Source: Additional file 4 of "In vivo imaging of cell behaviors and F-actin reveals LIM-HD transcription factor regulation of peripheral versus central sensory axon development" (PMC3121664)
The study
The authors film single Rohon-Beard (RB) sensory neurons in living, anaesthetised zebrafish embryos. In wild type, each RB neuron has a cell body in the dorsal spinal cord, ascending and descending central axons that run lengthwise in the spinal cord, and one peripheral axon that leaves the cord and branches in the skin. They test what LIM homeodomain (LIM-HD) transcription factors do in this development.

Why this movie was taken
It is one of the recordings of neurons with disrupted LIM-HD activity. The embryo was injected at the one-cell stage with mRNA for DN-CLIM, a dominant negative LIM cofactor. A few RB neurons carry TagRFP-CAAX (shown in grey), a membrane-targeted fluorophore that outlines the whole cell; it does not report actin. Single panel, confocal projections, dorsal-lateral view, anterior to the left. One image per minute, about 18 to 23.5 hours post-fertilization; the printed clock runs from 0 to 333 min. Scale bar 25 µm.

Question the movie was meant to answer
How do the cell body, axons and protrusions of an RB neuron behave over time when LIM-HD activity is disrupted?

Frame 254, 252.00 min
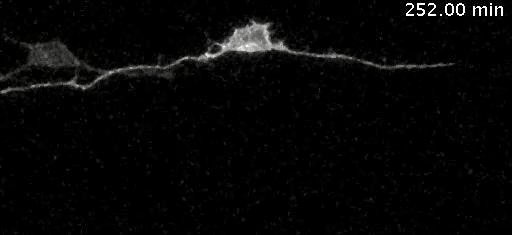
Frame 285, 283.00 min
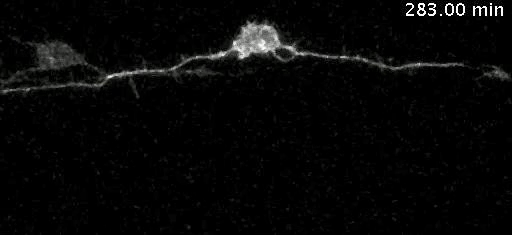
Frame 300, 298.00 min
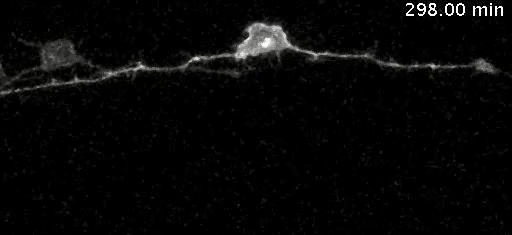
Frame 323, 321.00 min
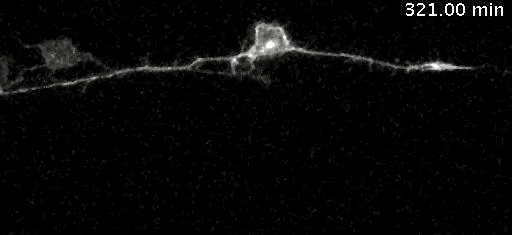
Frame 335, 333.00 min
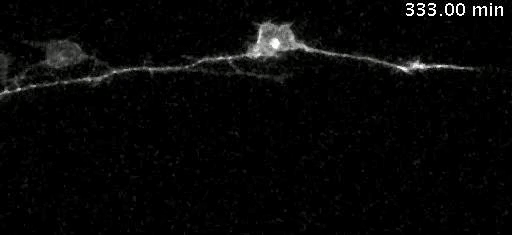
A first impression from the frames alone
Structure moving anteriorly along the descending axon: another neuron's growth cone or this axon's own retracting end. Seen: a splayed process appears at the posterior edge at about 273-285 min, reaches the dim end of the descending axon by 298 min, becomes a compact bright knot at 304 min with little visible tail, then a spindle with a posterior tail (313-333 min) while continuing anteriorly. The lengthening bright tail favours a foreign ascending axon using this one as a track. The knot with little tail at 304 min and the dim distal axon since about 247 min leave retraction of our own axon open. Either answer matters: the first shows central fasciculation in a DN-CLIM embryo, the second would show that a central axon is not maintained after LIM-HD disruption.

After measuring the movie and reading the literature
A neighbour's axon probably follows the filmed axon
Late in this one movie a growth-cone-like tip enters from the tail side and moves forward along the filmed nerve cell's axon, most likely a neighbour's axon joining the bundle, which the same paper already describes.

First, what did not come out for the claim. A foreign axon should leave two membranes behind its tip, and I cannot resolve them: the profile behind the spindle has one peak in three of three windows. Extra brightness is present 20-40 px behind the tip but not 40-60 px behind (1 of 21 frames above the well-focused host level at 50-60 px). That far region is also dimmed by imaging depth, so the test cannot decide there. A z trace or two-colour label cannot be made from this projection.

The observation itself is sound, one event in one neuron. A splayed process with anterior filopodia enters at the posterior edge around frame 274, meets the host axon's visible end near 299-302, condenses to a knot and continues forward as a spindle. Its peak moves at 52 um/h while the soma drifts the other way; other tracking choices gave 27-31 um/h.

Two arguments for retraction weaken. The fading of the distal axon is mostly optical: the same stretch faded from about frame 186 and returned within about two frames at 215-216, and part returned at 274. I infer depth loss and stack resetting. And the knot at 304 min does have a dim shaft behind it.

Signs of a growth cone are the anterior filopodia, one lying off the host line at frames 284-287, and a pace like the paper's phase III central growth. The best support is comparative. In S5, also DN-CLIM, a cone enters late from the same side and leaves a second, resolvable shaft. S6 shows a second process advancing under the descending axon, and wild-type S2 a neighbour's axon following the labelled one: three of five opened movies. None was noticed in S1 or S3.

The paper already reports this biology: central growth cones grow along neighbouring RB axons to form the dorsal longitudinal fasciculus, shown in wild type in Fig 1F, with neighbouring central growth cones marked in Fig 4B and, in DN-CLIM, Figs 5B, 5C and 6A. Its still of this movie, Fig 5A, stops at 200' and its text uses the movie for the missing peripheral axon. Bundling of this kind is also known for nucMLF axons.

Conclusion: a neighbour's ascending axon using this one as a track, 87% likely; own-axon retraction remains at about 10%. The cell's identity and any effect of DN-CLIM on bundling are untested. It is one more example of a described behaviour, so interest is low.

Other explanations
1) This neuron's own descending axon retracting, 0.10. For: collinear with the host; meets its visible end; one peak, not two, behind the spindle; signal 40-60 px behind is below the well-focused host level; host tip fate out of field unknown. Against: protrusive edge faces anteriorly; near tail 20-40 px behind is brighter than host alone late on; the dimming used as support is reversible and optical; speed matches growth; S5 shows the foreign-axon version.
2) Own tip turned back along its own shaft, 0.01. No U-turn seen in any opened movie.
3) Transported swelling or migrating cell, 0.01. Against: enters as a splayed growth cone with a trailing shaft.
4) Drift or refocus artefact, <0.01. Refocus changes shaft visibility; it does not give a steady 80 px displacement.

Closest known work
PMC3121664 (opened; the source): same cell type, label and behaviour in wild type (Fig 1F) and neighbour cones in DN-CLIM (Fig 5B,C, 6A). What is left as new: only one more, undescribed example. PMC2278142 (opened): zebrafish nucMLF growth cones fasciculate along neighbouring axons in vivo; different neuron, no LIM-HD disruption.

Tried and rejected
Distal axon loss (reversals at 215-216 and 274); drift (soma moves opposite); saturation and duplicates (none). My first brightness test at fixed x (201 to 546 at x=450-454) overstated the case because it includes spindle body; replaced by the distance-behind-peak test. Excess-signal centroid and leading-edge speeds (27 and 31 um/h) disagree with the peak track; set aside because host fluctuations trip the threshold and the tail biases the centroid, but they show the speed depends on method. Transverse width in single frames was too noisy. The S5 leading-edge tracker is unreliable after frame 325.

